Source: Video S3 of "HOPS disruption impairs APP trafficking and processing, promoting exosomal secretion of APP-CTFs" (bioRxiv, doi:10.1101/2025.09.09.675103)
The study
The authors ask how the HOPS complex, which regulates fusion of late endosomes and other carriers with lysosomes, affects trafficking and processing of amyloid precursor protein (APP) in HeLa cells and primary rat neurons.

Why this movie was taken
It follows APP carriers in dendrites of live rat hippocampal neurons at 8 days in vitro, with APP tagged at its N-terminus (HaloTag-APP, labelled with JFX650, cyan), which reports full-length APP and its soluble N-terminal fragment. LAMP1-GFP (orange) marks late endosomes and lysosomes; overlap looks pale or white. Left: control (mCherry in the paper). Right: ORF3a, a SARS-CoV-2 protein that binds the HOPS subunit VPS39 and is used to block HOPS. Top: overview, with a dashed line beside the chosen dendrite. Below: that 30 µm dendrite segment, straightened, as HaloTag-APP and LAMP1-GFP (inverted grey, dark is signal) and merge. Spinning disk, one frame per second for 2 min, labelled 10x real time; no clock. Scale bar 10 µm.

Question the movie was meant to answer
How are APP and LAMP1 distributed relative to each other in dendrites, and how do their compartments behave over time, in control and ORF3a neurons?

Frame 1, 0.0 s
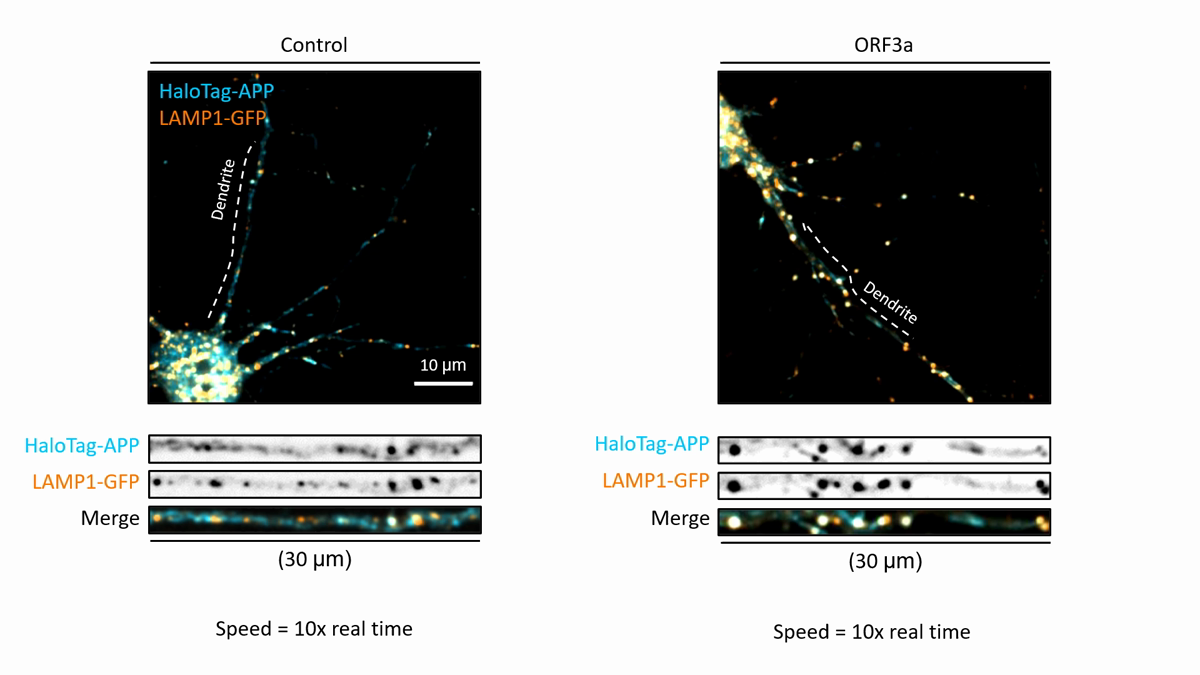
APP is made in the soma, passes through the Golgi and travels into dendrites in ER- and Golgi-derived carriers. Some reaches the surface, is re-internalised into endosomes, and there can be cleaved or sent on to lysosomes for degradation. That last step needs late endosomes to fuse with lysosomes: HOPS tethers the two membranes and promotes SNARE assembly. By binding VPS39, ORF3a should stall this step, so the comparison asks whether APP then builds up in LAMP1 compartments and whether those still move.

In the control dendrite, most APP lies outside LAMP1 organelles, in a nearly continuous, streaky distribution that probably combines ER, secretory carriers and early endosomes. LAMP1 marks separate small organelles, several with little APP; one bright organelle toward one end of the segment clearly holds both. The soma is crowded with both markers.

In the ORF3a dendrite, APP is instead concentrated in large, round organelles that nearly all carry LAMP1: about half of the APP signal lies over LAMP1, against about a fifth in the control. The rest is mostly in a few elongated, LAMP1-poor streaks. This fits cargo held in late endosomes that cannot fuse or degrade it, although poor lysosomal degradation from another ORF3a effect would look similar. The N-terminal tag cannot tell full-length APP from its soluble fragment, and one frame says nothing yet about movement.

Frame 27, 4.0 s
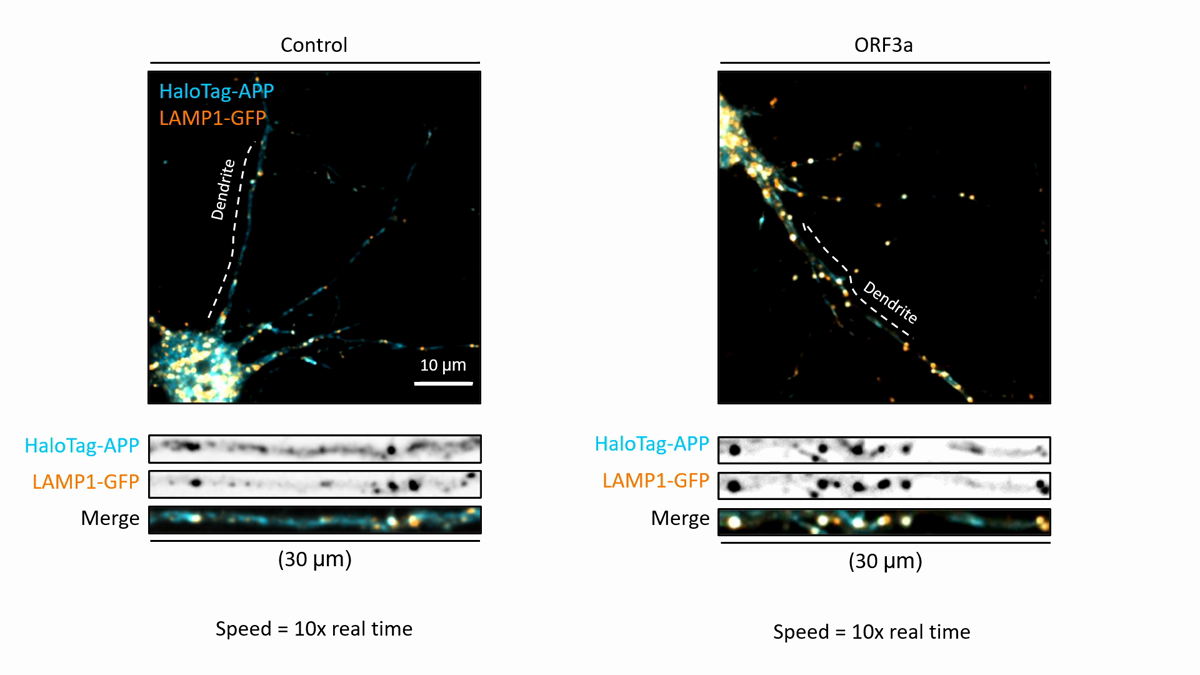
In the control dendrite, LAMP1 organelles are being redistributed while others stay put, which fits a mix of motor-driven and docked late endosomes and lysosomes. The opening image is held at first, so the early stillness is not biological. Once motion starts, the LAMP1 organelle at one end of the segment disappears, several faint ones between it and the bright pair fade or leave, and another appears at the opposite end. The two bright organelles barely move. A LAMP1 organelle near the first end now sits a micron or two from where one lay before and coincides with concentrated APP, so APP probably travels in or meets this compartment. With these gaps between frames I cannot prove it is the same organelle, or that fusion occurred.

The ORF3a dendrite still shows its held opening image, in which even faint APP and neighbouring neurites are unchanged. Its large organelles can therefore be read for content, as APP- and LAMP1-positive, but not yet for mobility.

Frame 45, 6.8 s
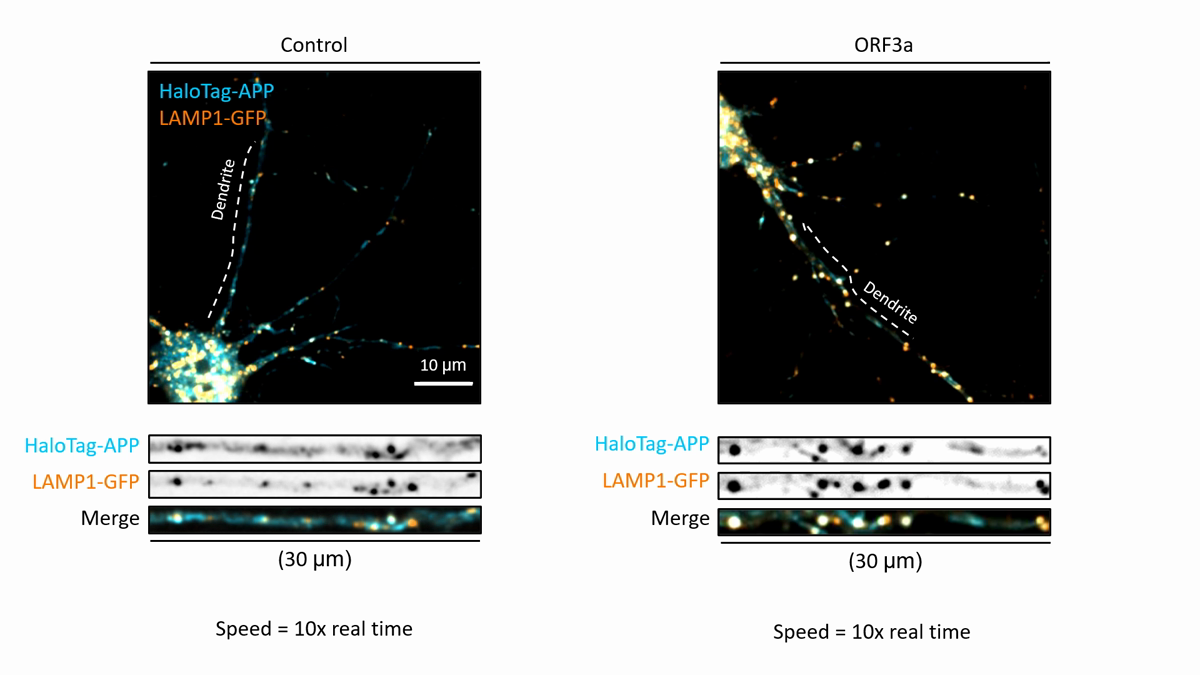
In the control dendrite, two stable LAMP1 organelles act as fixed landmarks while smaller ones move past them, suggesting that docked and motor-driven endolysosomes share the same stretch. These frames span only about 7 s of biological time, counting images taken one per second, because playback is nearer twice than ten times real time. In that time small LAMP1 organelles beside the outer landmark pass the inner, APP-rich one and spread beyond it toward the soma, at about 0.4 µm/s. APP patches also shift around it. They pass close together, but I see no clear merger.

Nearer the soma, an organelle carrying both markers moves about 1.7 µm in the same direction, at about 0.25 µm/s. Its APP peak stays with its LAMP1 throughout, so this is stronger evidence than before that APP travels with LAMP1. The slow pace may reflect brief motor engagement or tethering.

The ORF3a dendrite is still a held image, so the unchanged positions of its large double-positive organelles say nothing about their motility.

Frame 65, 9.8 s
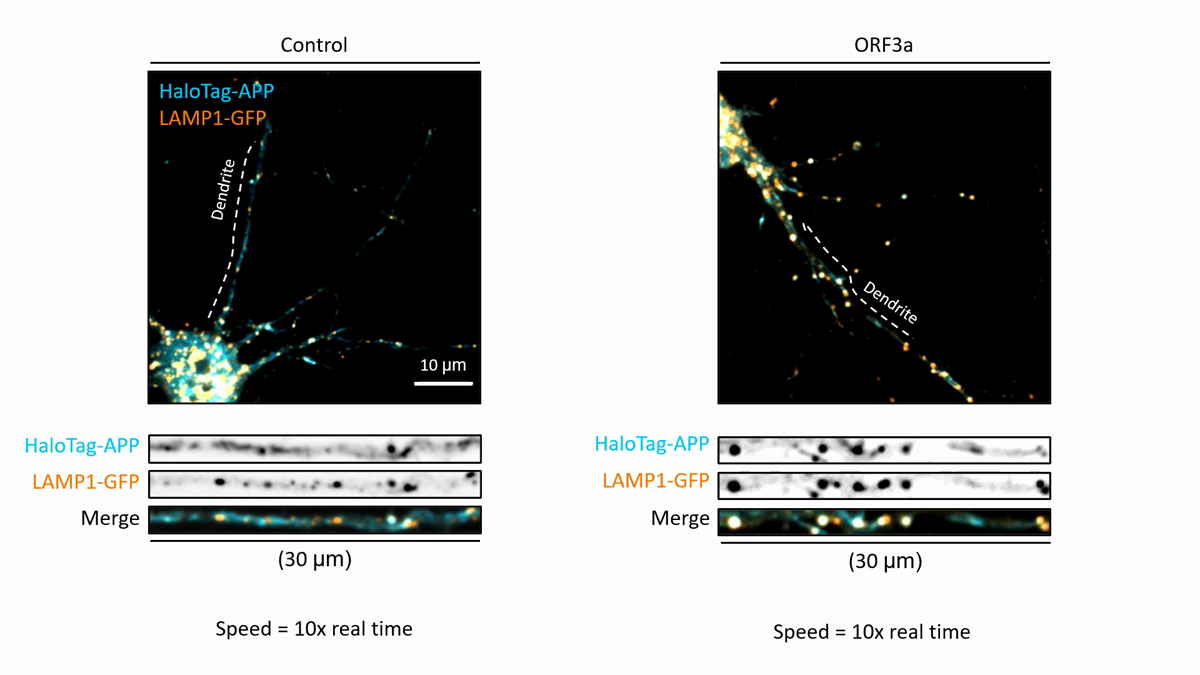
LAMP1 organelles in the control dendrite now move both ways, some fast. One sets out from the soma end about two-thirds of the way through these roughly 7 s of biological time and covers nearly 5 µm in 2 s (over 2 µm/s), well within motor-driven transport. It is LAMP1-rich with comparatively little APP, so the soma may supply degradative organelles to the dendrite. Farther out, the string beside the APP-rich landmark spreads about 3 µm toward the soma at about 0.5 µm/s. Mixed microtubule polarity, known from other work on dendrites, permits either direction with kinesin or dynein, and dynein carries dendritic late endosomes both ways (PMC10035078). The two landmarks stay put.

The double-positive organelle near the soma comes apart: its bright LAMP1 part runs on to the soma end while the concentrated APP lags a micron or two behind. The two were therefore probably a LAMP1 organelle and an APP carrier in contact rather than one compartment. The outward runner could be that LAMP1 organelle turning back.

In the ORF3a dendrite even faint APP and neighbouring neurites are unchanged, so this is still a held image. Its co-localisation stands; its motility cannot be read.

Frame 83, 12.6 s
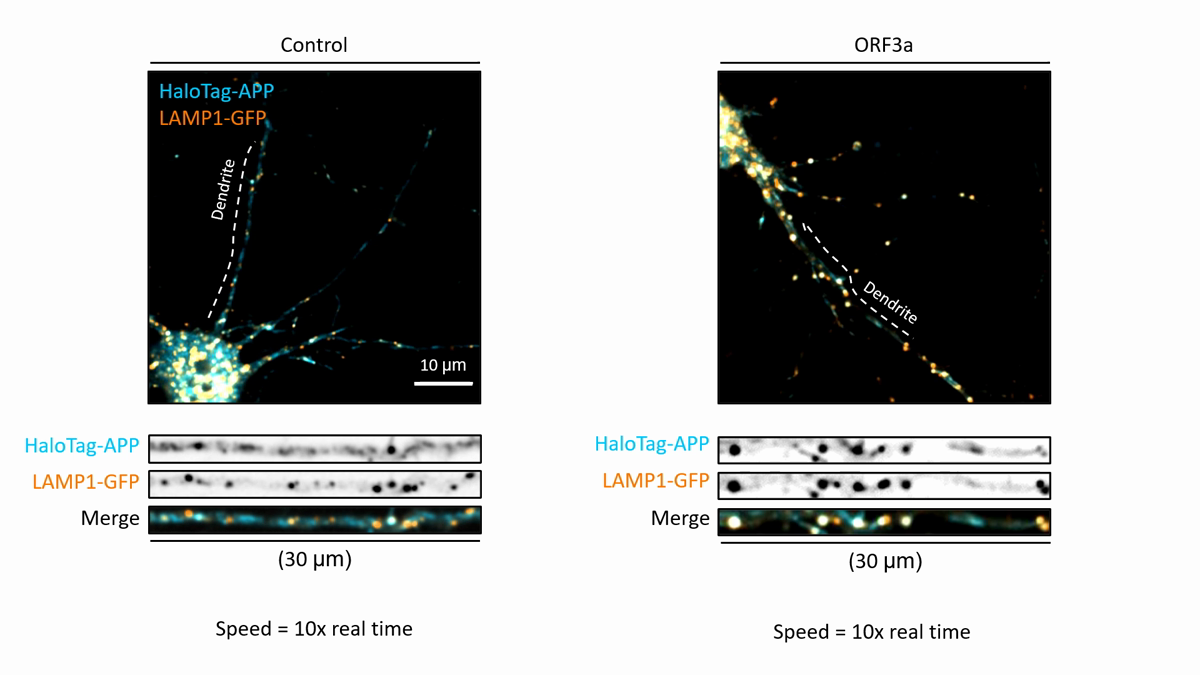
Endolysosomes in the control dendrite are moving in opposite directions along the same stretch. The LAMP1-rich organelle that came from the soma runs on outward, about 14 µm in roughly 6 s of biological time (about 2.4 µm/s), and arrives just over a micron short of the APP-rich landmark. On the way it meets another LAMP1 organelle moving toward the soma at about 0.7 µm/s. Their unchanged speeds on either side of the encounter are best explained by passing, probably on separate microtubules, though exchange during contact cannot be excluded. Meeting therefore does not oblige them to merge.

A further LAMP1 organelle enters from the soma and advances more slowly, at about 0.8 µm/s, supporting repeated supply. The landmark keeps its APP throughout, while the outward runner has no comparable APP peak, so APP content still differs between LAMP1 organelles.

The ORF3a dendrite is still a held image, including its faint APP.

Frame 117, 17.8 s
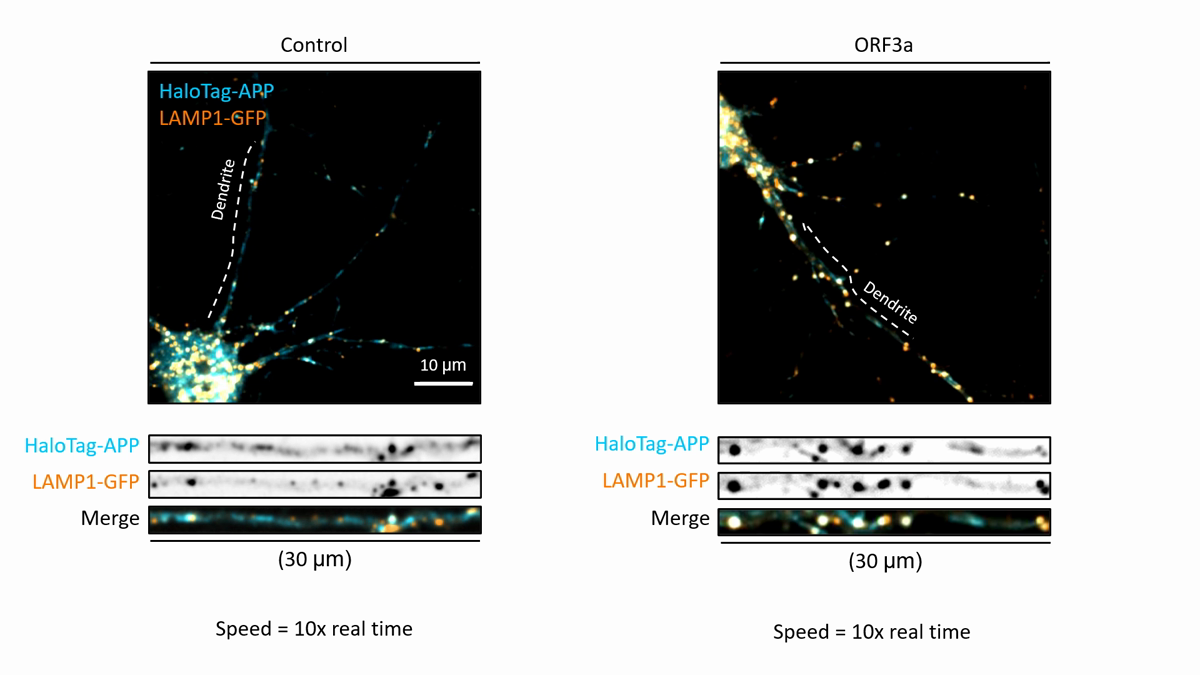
Endolysosomes in the control dendrite gather beside the APP-rich landmark, then come apart, suggesting a site where carriers can meet. Within a second or so of biological time, the outward runner passes the landmark and joins the outer landmark in one larger LAMP1 cluster. The cluster holds for about 9 s. It then stretches and splits: a LAMP1 organelle about the size of the runner moves off outward at about 2 µm/s, while the larger remainder starts toward the soma along the edge of the landmark. Two bodies of roughly the original sizes argue against complete fusion; transient contact or partial exchange remains possible.

A compact APP spot lies on the soma side of the cluster throughout and moves soma-ward with it, probably a carrier attached to it. The landmark keeps its own APP.

Nearer the soma, LAMP1 organelles move inward. One covers about 9 µm in 11 s, at about 1 µm/s until it slows, and ends coincident with concentrated APP, by cargo acquisition or overlap with an APP patch already there.

The ORF3a dendrite is still a held image, so only co-localisation can be read.

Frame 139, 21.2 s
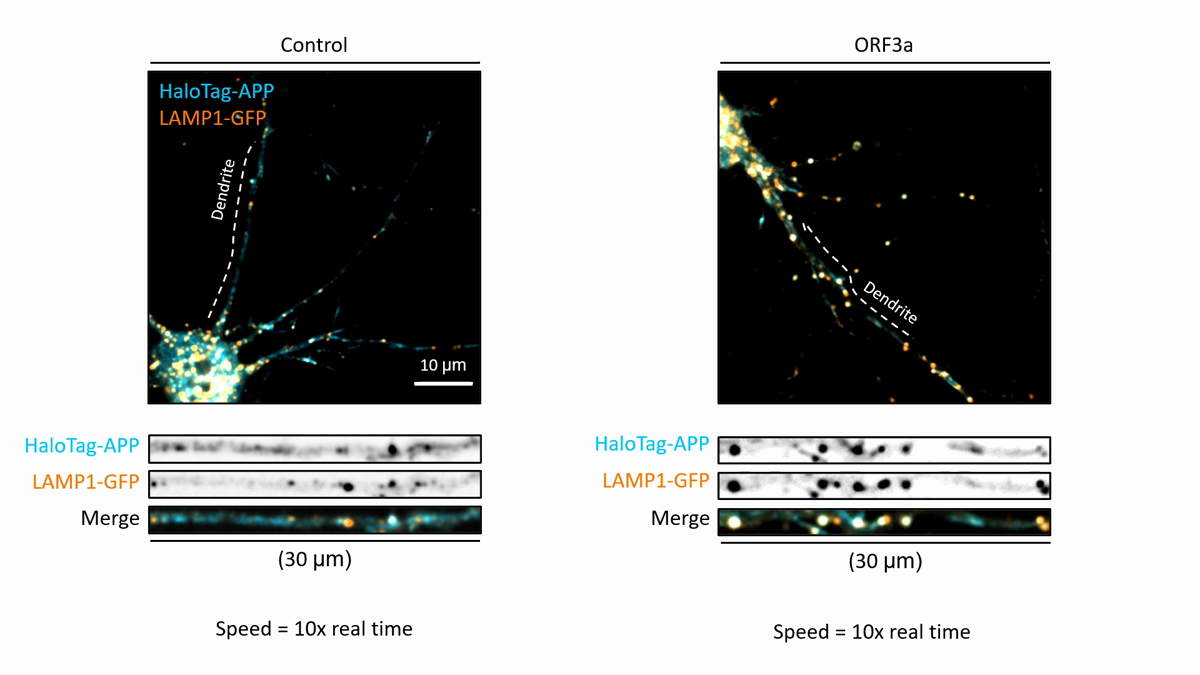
Endolysosomes in the control dendrite leave the meeting site while the APP-rich landmark stays anchored, so the gathering was temporary. A LAMP1-rich body moves away toward the soma, covering about 4 µm in roughly 7 s of biological time (0.6 µm/s). The outer landmark is no longer in its old place, so this body is probably that long-stationary organelle now engaged by motors, alone or with others. A modest APP peak lies just on its soma side by the end, but LAMP1 dominates. The separation weakens complete fusion further; partial exchange stays open.

Farther out, a LAMP1 organelle moves outward at about 0.5 µm/s and is lost, and the one that had rested near the outer end goes too, both probably leaving the segment. Near the soma, the organelle noted earlier pauses about 2 s, moves inward at about 1 µm/s, and is lost at the soma end, probably entering the soma. Its match with concentrated APP soon weakens, favouring chance overlap over cargo acquisition.

The ORF3a dendrite is still a held image, so its motility cannot be judged.

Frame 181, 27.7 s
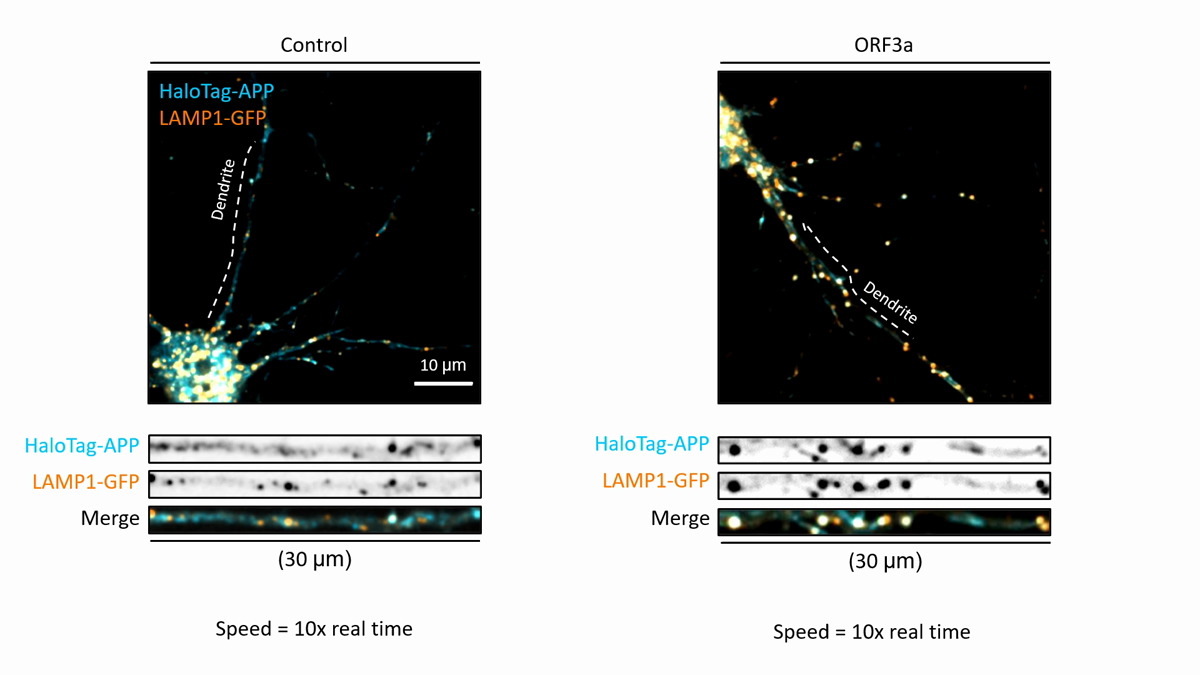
The LAMP1-rich body in the control dendrite keeps hauling toward the soma and now resolves into parts, favouring a tight cluster over one organelle. It travels about 5.5 µm in roughly 14 s of biological time (0.4 µm/s) in small, steady steps, with no long pause. Late in the run it looks double, and a smaller LAMP1 organelle then draws ahead at about 1 µm/s until it is about 2.5 µm in front. Separation of tethered organelles is the simplest reading, but fission or an organelle passing by would look similar. A modest APP peak stays just to its soma side for much of the run, so an APP carrier probably travels attached to it without merging.

The landmark holds its place and APP, while an APP streak along its outer side strengthens and then partly breaks up. A concentrated APP spot with little LAMP1 also appears at the outer end. Small LAMP1 organelles collect at the soma end, consistent with renewed supply.

The ORF3a dendrite is still a held image.

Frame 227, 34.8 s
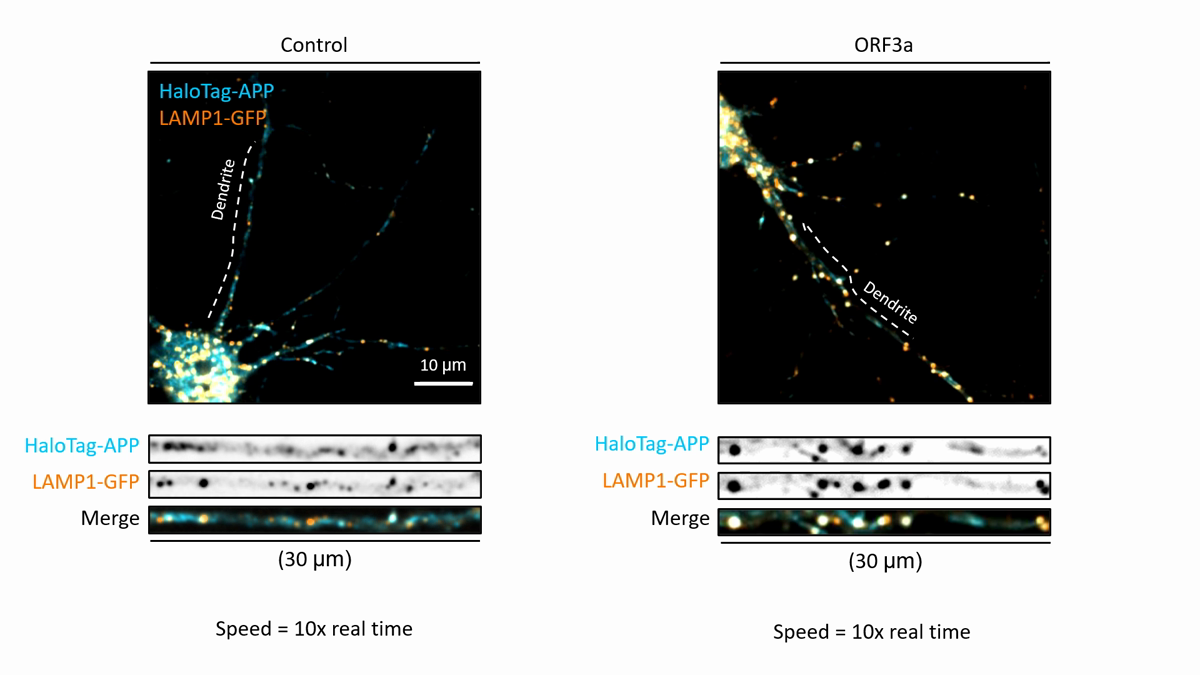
LAMP1 organelles in the control dendrite meet and part twice without lasting fusion, the clearest encounters so far. A LAMP1-rich organelle leaves the soma end and runs outward at 1 to 2 µm/s. About 6 µm out it crosses the small one that had drawn ahead of the inward body; neither changes pace, and the small one goes on to the soma end. The runner then slows to a few tenths of a micron per second as it nears the inward body. The two coincide for about a second some 10 µm out, separate slowly, then speed up to 1 to 2 µm/s. The outgoing organelle ends about 15 µm out and the incoming one about 5 µm from the soma.

Passing is the simplest reading: the slightly brighter LAMP1 organelle arrives from outside and is again the brighter one on the soma side afterwards. The difference is small, so mutual reversal cannot be excluded, and neither keeps a steady APP peak that would identify it. The inward body has left behind the APP it travelled with. The shared slowing probably reflects crowding or brief tethering; a small content exchange would not be seen. Even with HOPS presumably available, then, contact need not end in fusion.

The landmark keeps its place and APP. APP strengthens near the soma, partly overlapping small LAMP1 organelles. The ORF3a dendrite is still a held image.

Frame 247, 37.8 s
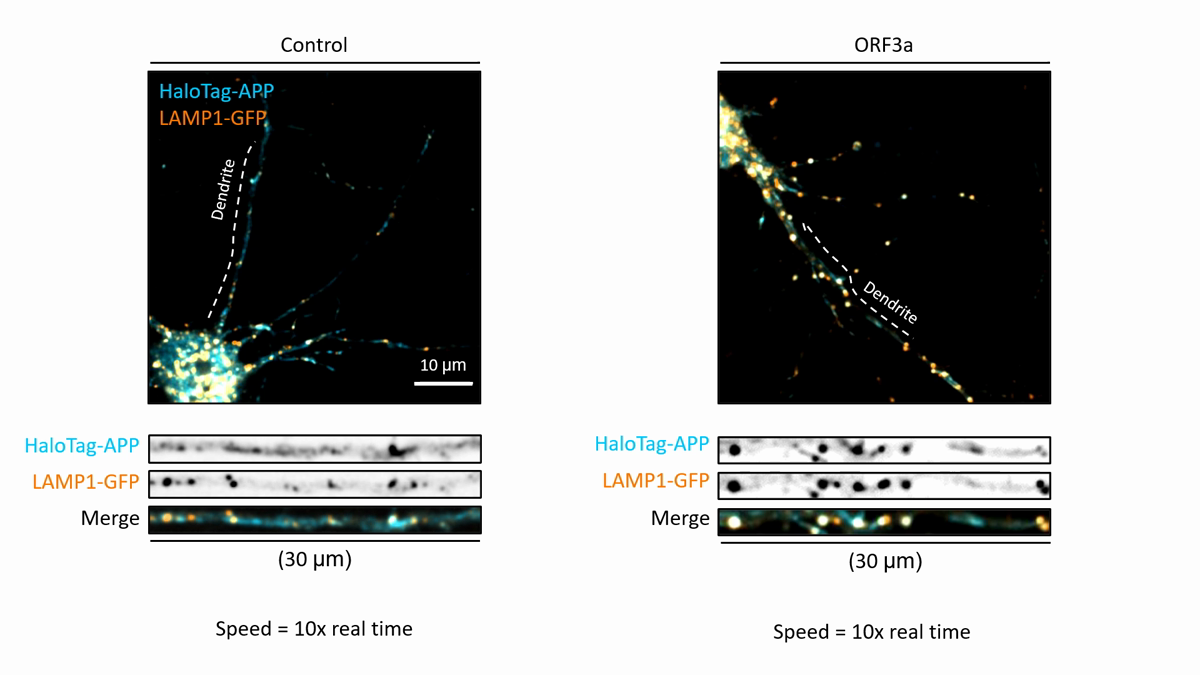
The LAMP1-rich organelle that had run outward in the control dendrite reverses, showing that one endolysosome can switch direction, probably by changing motors or moving onto oppositely oriented microtubules. It turns back from about 15 µm out and covers some 7 µm toward the soma, slowly at first and then in a longer step. It still carries little APP. Reversal makes the mutual-turnaround reading of the earlier encounter more plausible than I allowed.

Nearer the soma, small LAMP1 organelles move outward as the brighter one drifts inward. They crowd into a single elongated mass, then appear as separate bodies again, so contact is again temporary. One outgoing organelle probably meets the returning runner: the two lie side by side across the dendrite, as expected on separate tracks.

APP near the soma thins, while APP at the anchored landmark grows and spreads outward, probably by carriers arriving beside it; uptake into its lumen is not shown.

The ORF3a dendrite remains identical.

